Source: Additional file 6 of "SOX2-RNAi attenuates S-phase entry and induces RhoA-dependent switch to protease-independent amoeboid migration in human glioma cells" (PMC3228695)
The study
The authors use retroviral shRNA vectors to knock down the transcription factor SOX2 in the human glioma cell lines U343-MG and U373-MG, and test what this does to proliferation, cell shape, adhesion and migration.

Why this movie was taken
It is a drug test of the RhoA/ROCK pathway, which regulates contractile actin and myosin. It shows U343-MG cells with SOX2 knocked down, treated with Y27632, an inhibitor of ROCK kinases. Green is EGFP expressed from the shRNA vector; it marks transduced cells and is not a reporter of ROCK activity. Live imaging began five days after transduction, at 37°C and 5% CO2. Single panel, no untreated control in view. The printed clock (h:min:s) runs from 0 to about 1 h 50 min; 167 frames suggest about 40 s per frame, although the methods state 5 or 10 min. The matching figure says the inhibitor was added at time 0; that this also holds for the movie file is likely but not stated. No scale bar.

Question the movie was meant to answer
Does the shape or surface activity of these cells change in the presence of the ROCK inhibitor, and if so, how and when?

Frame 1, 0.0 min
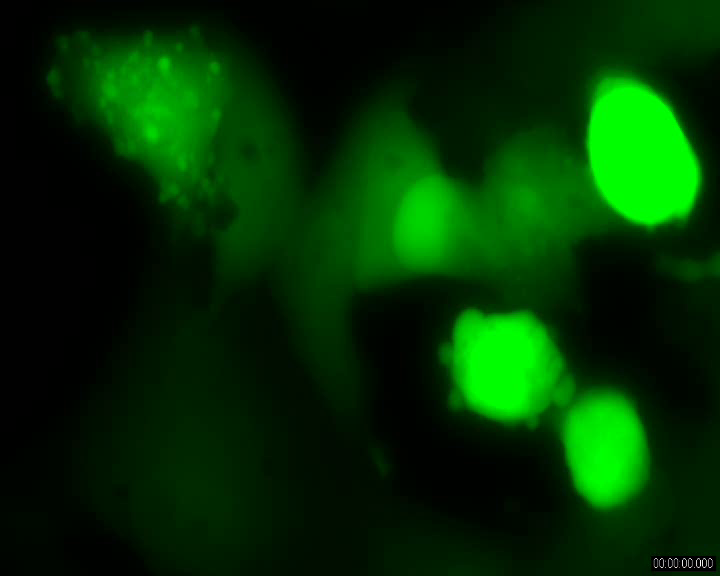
These are human glioma cells whose SOX2 has been knocked down by a retroviral shRNA. EGFP from the same vector fills the cytoplasm, so it outlines each transduced cell but does not report ROCK activity. Under the membrane lies a cortex of actin and myosin II. RhoA activates ROCK, which raises myosin light-chain phosphorylation, partly by inhibiting the opposing phosphatase, and so keeps the cortex under tension. In other cells, when that tension raises internal pressure and the membrane detaches or the cortex ruptures locally, cytoplasm pushes out a round bleb; actin then reassembles beneath it and myosin pulls it back. Y27632 should remove the contractile drive, so the movie tests whether surface activity depends on ROCK.

At the start the cells are in mixed states, and a first image cannot show whether the drug is already present. One rounded cell carries knob-like, EGFP-filled protrusions around its edge, as expected of blebs on a contracted cell, and a flatter cell is studded with much smaller beads over its surface and margin. Two other strongly expressing cells are compact and nearly smooth, and the dimmer cells packed between them are smooth too. A still cannot show whether the protrusions are cycling, or whether the rounded, knobbly cell is instead dying or dividing.

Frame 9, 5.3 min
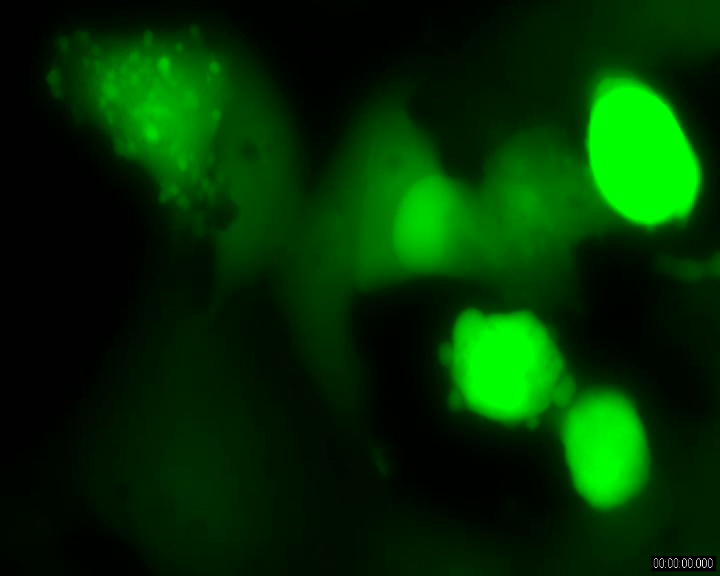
The cells show no change, and this says nothing yet about their response to the inhibitor, because the printed clock still reads zero. Every knob on the rounded cell, every small bead on the flatter one and the outlines of the spread neighbours are the same, so this is almost certainly the first image being held rather than a later time point. The stillness should not be read as stalled blebs or as a rapid drug effect. In other cells a bleb typically grows for 10 to 30 s and retracts over 1 to 2 min (PMC4632591), so five real minutes would probably have rearranged an actively blebbing surface.

An interval of about 40 s per frame therefore cannot be the sampling interval: each image is repeated, and the real spacing can be read only from the printed clock. At a spacing of several minutes or more, the movie can show whether protrusions persist or disappear, but not follow a single bleb cycle.

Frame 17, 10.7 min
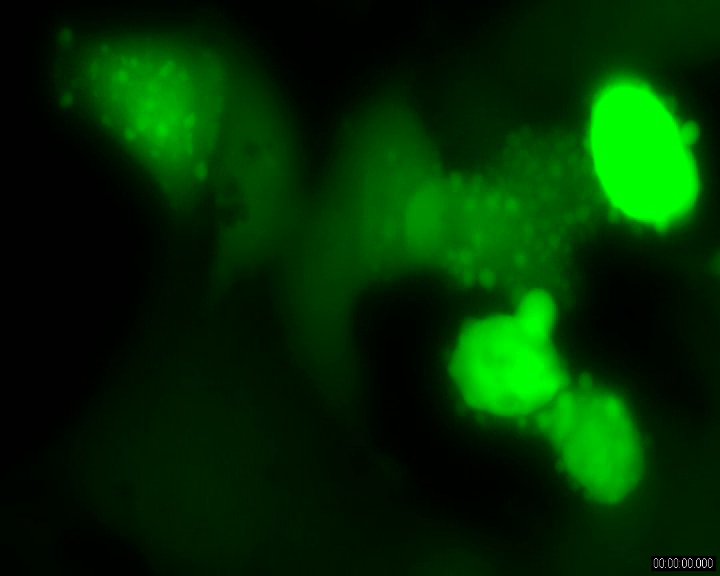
Blebbing has spread to more cells, with no sign yet of ROCK inhibition. By 20 min on the printed clock, the rounded cell has replaced its earlier knobs, small protrusions have appeared on both compact cells that began nearly smooth, and the dim cells packed between them, smooth at first, are covered in fine beads. Over the same step the flatter cell came to carry fewer beads, roughly 30 instead of about 40. In the next image, the rounded cell carries a large new bleb and the compact cells' protrusions have rearranged, while bead numbers on the flatter and dim cells are about the same. This turnover argues against fixed debris and suggests cortices under myosin tension, though a focus shift could contribute to the beads newly seen on the dim cells.

The clock has now returned to zero, suggesting a second recording, with the earlier images probably a pre-treatment baseline. If Y27632 was added at this second zero, this image shows the cells before it could act; the file does not confirm this.

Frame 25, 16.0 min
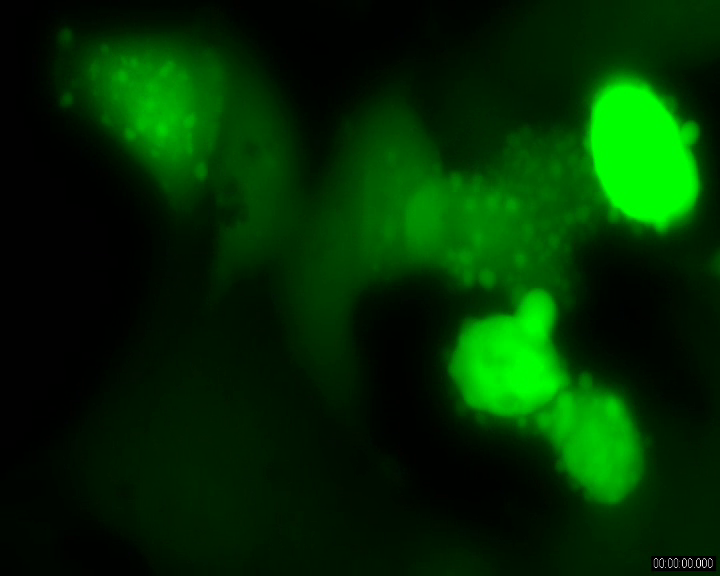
The cells show no change, because the printed clock still reads zero and this is the same image held. The large bleb on the rounded cell is therefore not shown to have persisted for minutes, and the beads on the dim middle cells have not stalled. Nothing here yet bears on ROCK inhibition.

This image does serve as a possible reference for the drug. Blebs occur on rounded and compact cells and also, as small beads, on the flatter cell and the dim middle cells, so the surface activity is probably not confined to cells that are dividing or dying. If myosin tension maintained by ROCK drives it, inhibition should remove blebs without replacement across all these cell shapes, perhaps with compact cells relaxing and spreading. If blebs keep turning over, the drug has not yet acted or another source of contractility is sustaining them.

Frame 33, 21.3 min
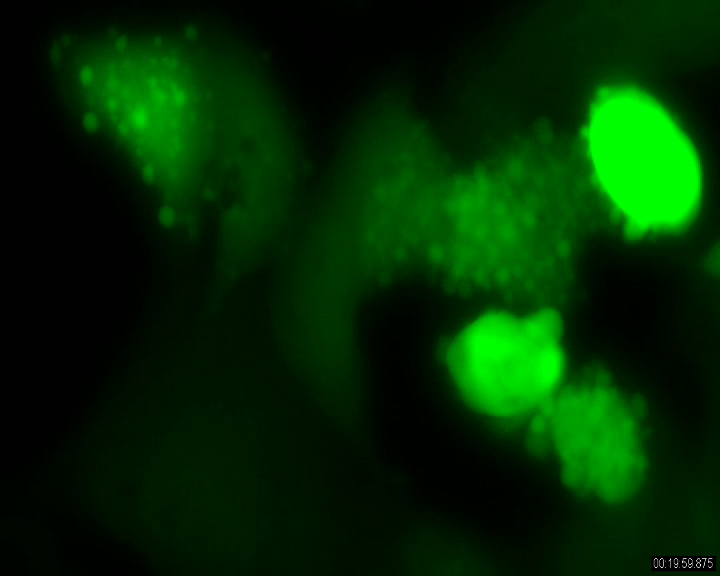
The cells are still blebbing 20 min into the second recording, so the cortex still appears to be under enough myosin tension to push out membrane. On the rounded cell, the tall bleb has given way to a shorter, broader protrusion at the same site. The brightest compact cell has lost the bleb on its outer flank but carries new ones elsewhere on its margin. The other compact cell has become more lobed, the flatter cell has a new set of beads along its margin, and the dim middle cells are beaded more densely, with beads now clearer on the neighbour beside them as well. None has visibly relaxed or spread.

In other cells Y27632 usually weakens contractility within minutes to tens of minutes. If it was added at this second zero, inhibition is therefore slow or incomplete, or another myosin activator, such as MLCK, is probably sustaining the tension. Equally, the drug may not have been added yet. With only two real time points, the rate of blebbing cannot be measured.

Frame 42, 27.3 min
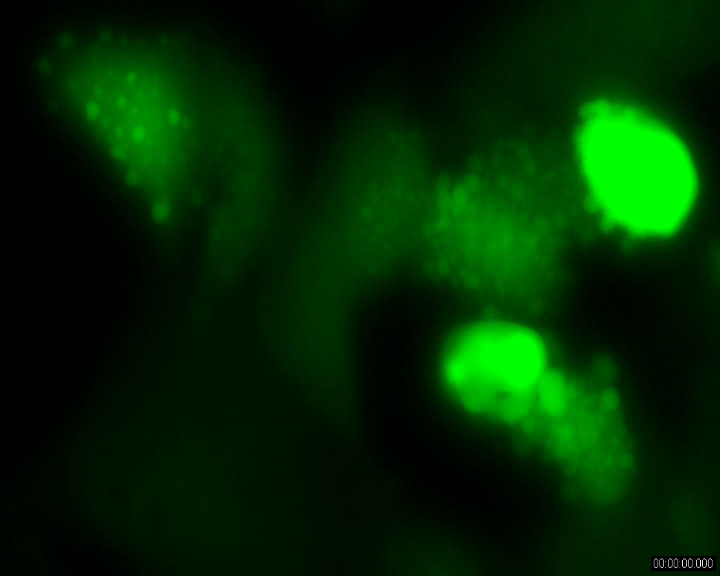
The cells are still blebbing, so cortical contractility persists and no ROCK inhibition is evident. By 40 min of the second recording, the brightest compact cell had withdrawn the cluster of blebs at its lower pole. Meanwhile the two touching cells had pushed out broad lobes and round beads, and fine beads covered the flatter cell and the middle cells, with a few on dim neighbours that began smooth. Blebbing has thus reached most of the labelled cells here, though a shift of focus could help reveal it on the dimmest ones.

The clock has since returned to zero a second time, after an unknown gap. The rounder of the touching cells has replaced its broad lobes with a smooth upper dome over low lobes along its lower side, its partner remains lobed, and the brightest cell has fresh small blebs at both ends. This opposite behaviour in neighbours fits asynchronous bleb cycles better than a shared drug response.

The second zero is therefore no longer the favoured time of Y27632 addition: the continued blebbing I attributed to slow or incomplete inhibition may simply be untreated activity. This third zero is another candidate, still unconfirmed.

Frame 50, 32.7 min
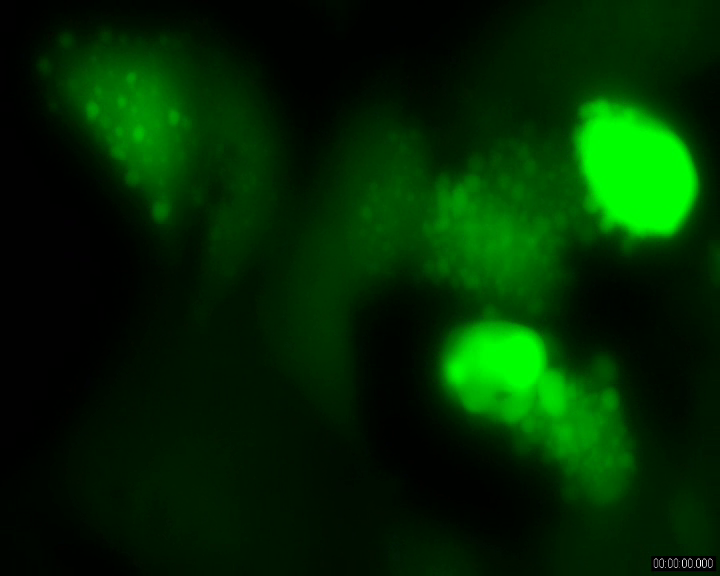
The cells show no change: the printed clock still reads zero and every bleb keeps its exact shape, so this is the third recording's first image being held, and it says nothing about ROCK inhibition or bleb lifetime.

As a possible new baseline, it shows blebs on nearly every cell with clear EGFP signal. Fine beads cover the flatter cell and the cells packed in the middle, coarser lobes cover the lower of the two touching cells, and small blebs fringe the brightest one. Only the rounder touching cell is partly smooth, along its upper dome, so smoothness there at later times could not by itself be credited to Y27632. Loss of the beads and lobes across the other cells, without replacement, would be the stronger sign that cortical tension has fallen.

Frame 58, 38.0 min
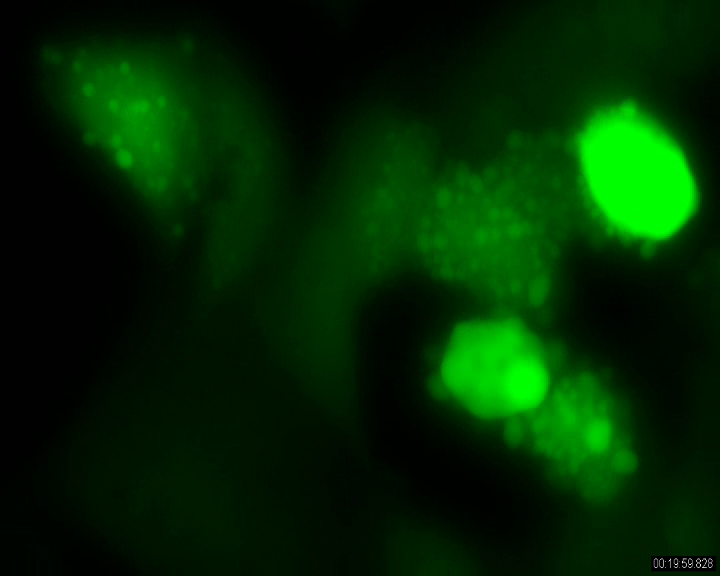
The cells are still blebbing 20 min into the third recording, so their cortex still seems to be under myosin tension, with no sign of ROCK inhibition. The rounder touching cell has lost its smooth dome: its outline is now angular, with a bright round bulge facing its partner and small blebs on the opposite flank. The partner has pushed out new round blebs at its margin. The brightest cell has lost the cluster at its upper tip but gained small blebs along its upper edge and lower pole. The flatter beaded cell has rearranged its beads, and the middle cells have a new elongated bleb at their lower corner; their crisper beads could partly be focus.

If Y27632 was added at this third zero, 20 min has not removed the contractile drive, but these may still be untreated cells. The clock again jumped directly by 20 min, so many bleb cycles could pass unseen between images.

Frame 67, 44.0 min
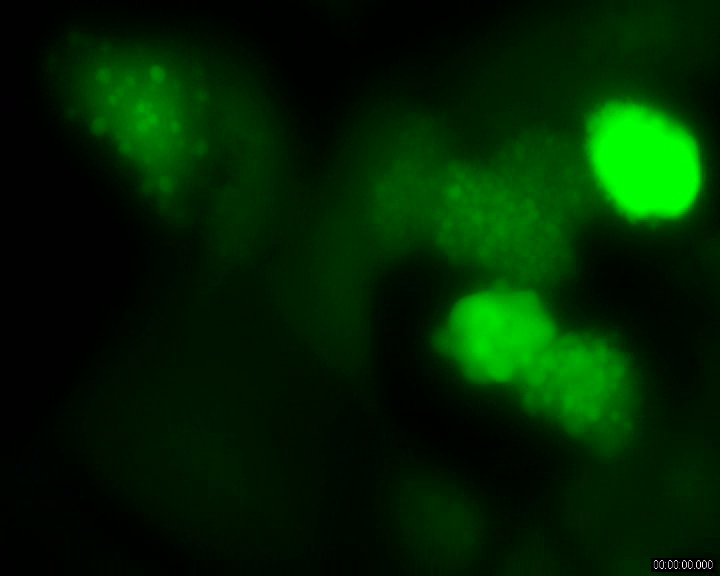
The cells were still blebbing at 40 min of the third recording, so their cortex was still contractile. The rounder touching cell's bulge had become a distinct round bleb against its partner, which had pushed out separate blebs along its margin, and the brightest cell had grown a new row of knobs along its upper edge.

The clock has now returned to zero again after an unknown gap, and large blebs are fewer on several cells at once. The rounder cell has lost its big bleb but keeps a lumpy outline, its partner carries fine beads instead of discrete blebs, and the brightest cell is edged only by small bumps. The small beads are hardly reduced: about 27 on the flatter cell and 33 on the middle cells, against 31 and 39 before. A partial fall in cortical tension would fit, but softer focus could hide or flatten blebs. The field has shifted about twice as far as at the previous restart, so the dish was probably handled, perhaps to add Y27632. This zero is therefore a plausible but unconfirmed drug time; no cell has clearly spread.

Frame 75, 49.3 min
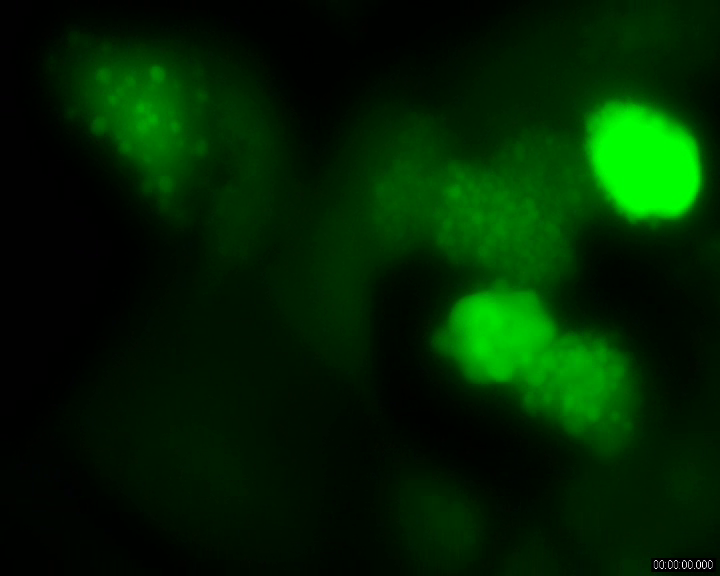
The cells show no change: the printed clock still reads zero and every bead and lobe keeps its exact shape, so this is the fourth recording's first image being held. The scarcity of large blebs therefore still rests on a single moment and has not been shown to last, and the frozen fine beads are not evidence of a stalled cortex.

If Y27632 was added here, this image is the baseline. The flatter cell and the dim middle cells are still beaded, the lower touching cell is covered in fine beads, its rounder partner is lumpy, and the brightest cell has small bumps at its margin; its saturated EGFP would hide any on its upper face. Large blebs returning at later times would point to ordinary cycling or a focus change. Loss of the remaining beads from all of these cells, especially with spreading, would better fit falling myosin tension.

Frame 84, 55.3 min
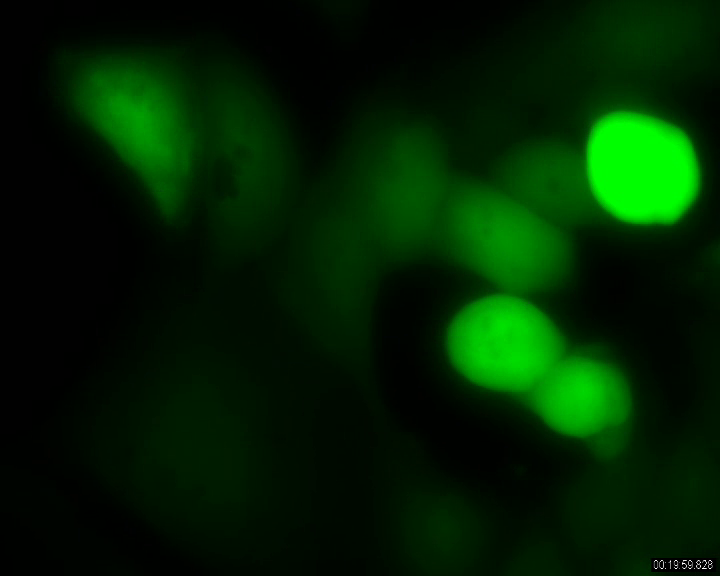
The cells have stopped blebbing almost everywhere, the first shared change in the movie and what falling myosin tension under ROCK inhibition should produce. By 10 min of this recording, the beaded middle area had resolved into at least three separate, smooth-edged cells, its countable beads falling from about 33 to 8. The lower touching cell had drawn into a compact, brighter, smooth body beside a dim lobe, the brightest cell had lost its bumps, and the rounder touching cell kept only a small side bleb. The flatter cell was still beaded (about 29 beads), but by 20 min its beads and that last bleb had gone too. The focal plane probably changed between 0 and 10 min, and the middle cells had also looked smooth in the movie's first image, so focus may help their smoothing. The flatter cell is the cleaner case: it was beaded in every earlier image, and cleared between two images of equal sharpness.

Probably, less phosphorylated myosin light chain leaves too little cortical pressure to start new blebs, while existing ones are reabsorbed. This strongly favours Y27632 addition near the fourth zero. Blebbing stops before any obvious spreading. The clock now steps by 10 min, fitting the stated methods for this recording.

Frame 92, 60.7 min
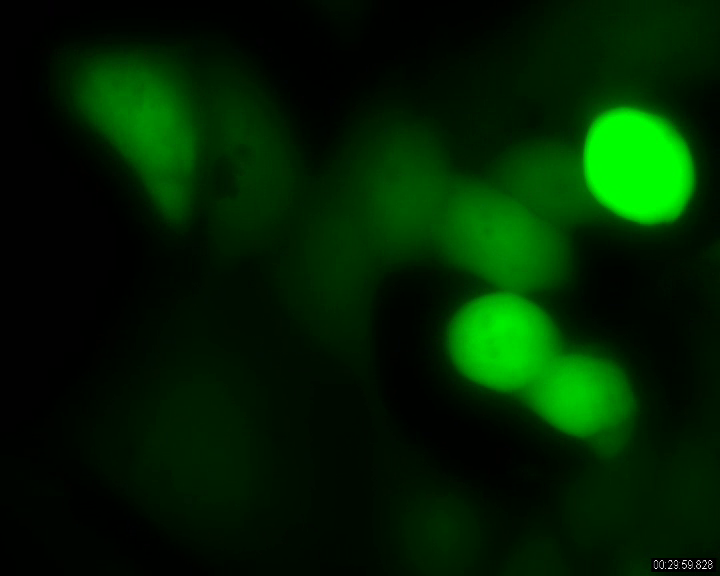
The cells remain quiet at 30 min of this recording: no bleb has regrown on any clearly labelled cell. Two successive time points, 20 and 30 min, are now essentially bleb-free. Every image of the three earlier recordings and the first two of this one showed blebs on at least some cells, so a lull shared by all of them is unlikely and a sustained fall in cortical tension, as expected of ROCK inhibition, fits better.

The remaining changes are slow and small. The brightest cell has lost its slight corners and the notch at its lower edge and become a more even oval, while the lower touching cell has broadened toward its dim lobe, which now blends more with the body. A slackened cortex probably lets membrane unevenness smooth out, though slight movement or focus could contribute. The flatter cell's lower end is a little broader, but no cell has clearly spread, and the rounded ones stay rounded. Weak adhesion may limit spreading, or it may simply take longer than stopping blebs.

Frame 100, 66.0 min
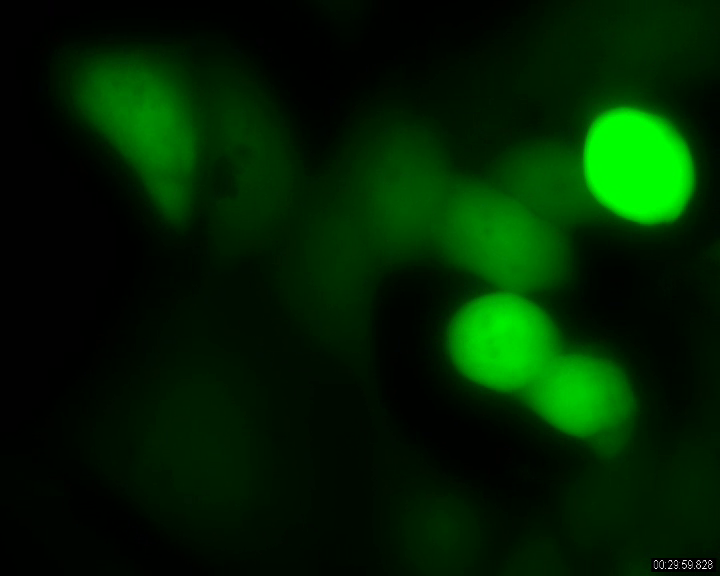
The cells show no change: the printed clock stays at 30 min and every outline is identical, so this is one image being held. It does not extend the bleb-free period, which still rests on the 20 and 30 min time points, and it cannot show whether the rounded cells will go on to spread.

The held image does help with one alternative. All the labelled cells still hold their cytoplasmic EGFP inside clear boundaries, so they have not stopped blebbing because their membranes ruptured; a loss of contractility in intact cells, as expected of ROCK inhibition, remains the better explanation. A fall in ATP could also quiet the cortex, and EGFP would not reveal that.

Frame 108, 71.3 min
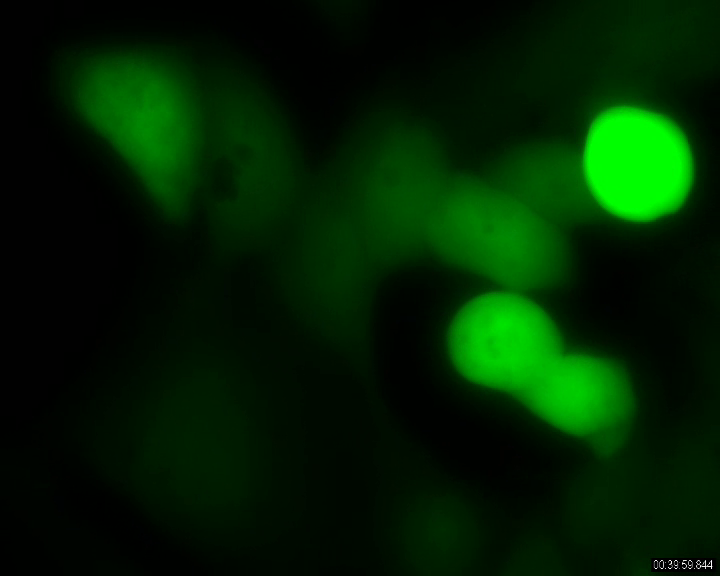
The cells are still bleb-free at 40 min of this recording, so the quiet state now spans three real time points, 20, 30 and 40 min, as expected if ROCK inhibition is keeping myosin tension low. No labelled cell has regrown beads or knobs, and none has lost its EGFP.

Shape is still changing slowly. The two touching cells now meet across a wider neck, about 0.6 of the rounder cell's width against 0.5 at 30 min and 0.4 at 10 min, with the notch along their lower side largely filled in. Softer cortices probably let them deform against each other, or one is beginning to spread along its neighbour; overlap in this view could also look like a broader contact. The brightest cell has shortened slightly and become rounder, the opposite of spreading, and the middle cell reaches a little farther toward its dim neighbour. The flatter cell's lower tip looks blunter, perhaps partly from focus. These uneven changes suggest that inhibition stops blebbing in all the cells, while later reshaping depends on each cell's adhesion and contacts.

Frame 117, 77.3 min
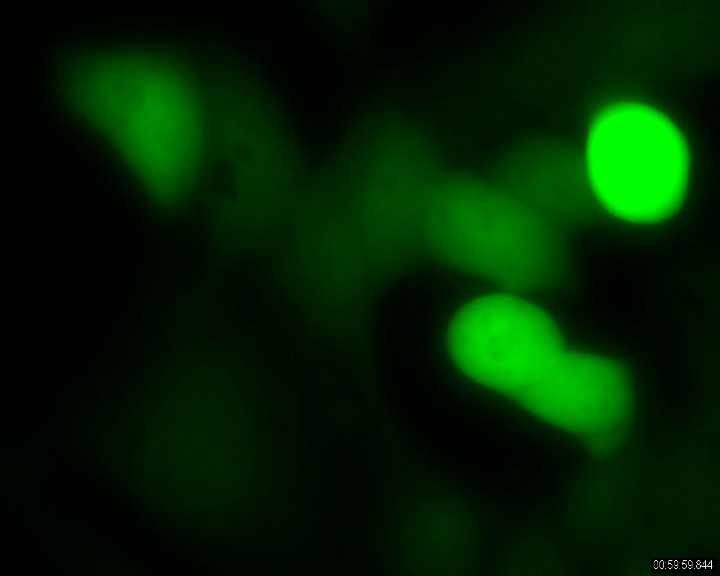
The cells remain bleb-free at 50 and 60 min of this recording. The quiet state now spans five real time points, from 20 to 60 min, which fits sustained loss of ROCK-driven cortical tension and makes a brief lull very unlikely.

Slow reshaping continues at both steps. The touching cells' neck has widened further, to about 0.7 of the rounder cell's width, but by less than it had between 10 and 40 min. The dip in EGFP that marked their contact, about 30% at 10 min, is essentially gone by 50 min. By 60 min the rounder cell has become an oval drawn out toward its partner, whose dim lobe now runs more smoothly into the body. With less tension to hold them round, these cells are probably deforming along their contact, though overlap in depth, a turn or even joined cytoplasm could look similar.

The brightest cell has become narrower and longer, reversing its earlier rounding, so that rounding was not a steady trend. The flatter cell's lower tip has drawn back a little, so spreading is not general. EGFP stays inside every labelled cell, arguing against membrane rupture.

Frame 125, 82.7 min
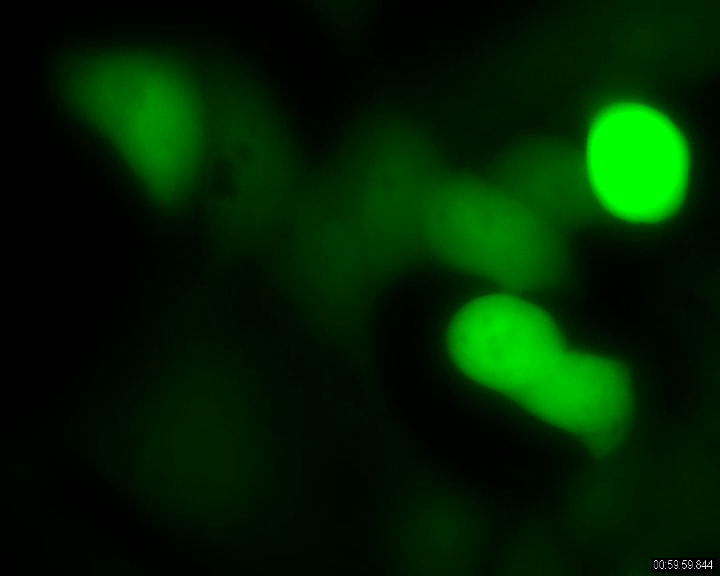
The cells show no change: the printed clock stays at 60 min of this recording and every outline is identical, so one image is being held. The bleb-free state still rests on the five time points from 20 to 60 min, and the stillness does not mean the slow reshaping of the touching cells has finished.

The held image shows where the cells stand after probably an hour of ROCK inhibition. Their surfaces are smooth, but their overall shapes still differ: the brightest cell is a compact oval, the touching pair is joined across a broad neck, and the flatter cell is still spread. Low myosin tension would explain the shared loss of blebs, while adhesion and cell contacts probably set each cell's shape. The rounder touching cell contains a few small dark spots that exclude EGFP, perhaps nucleoli or vacuoles. If they are nucleoli, this cell is not in mid-mitosis, but the image cannot distinguish the two.

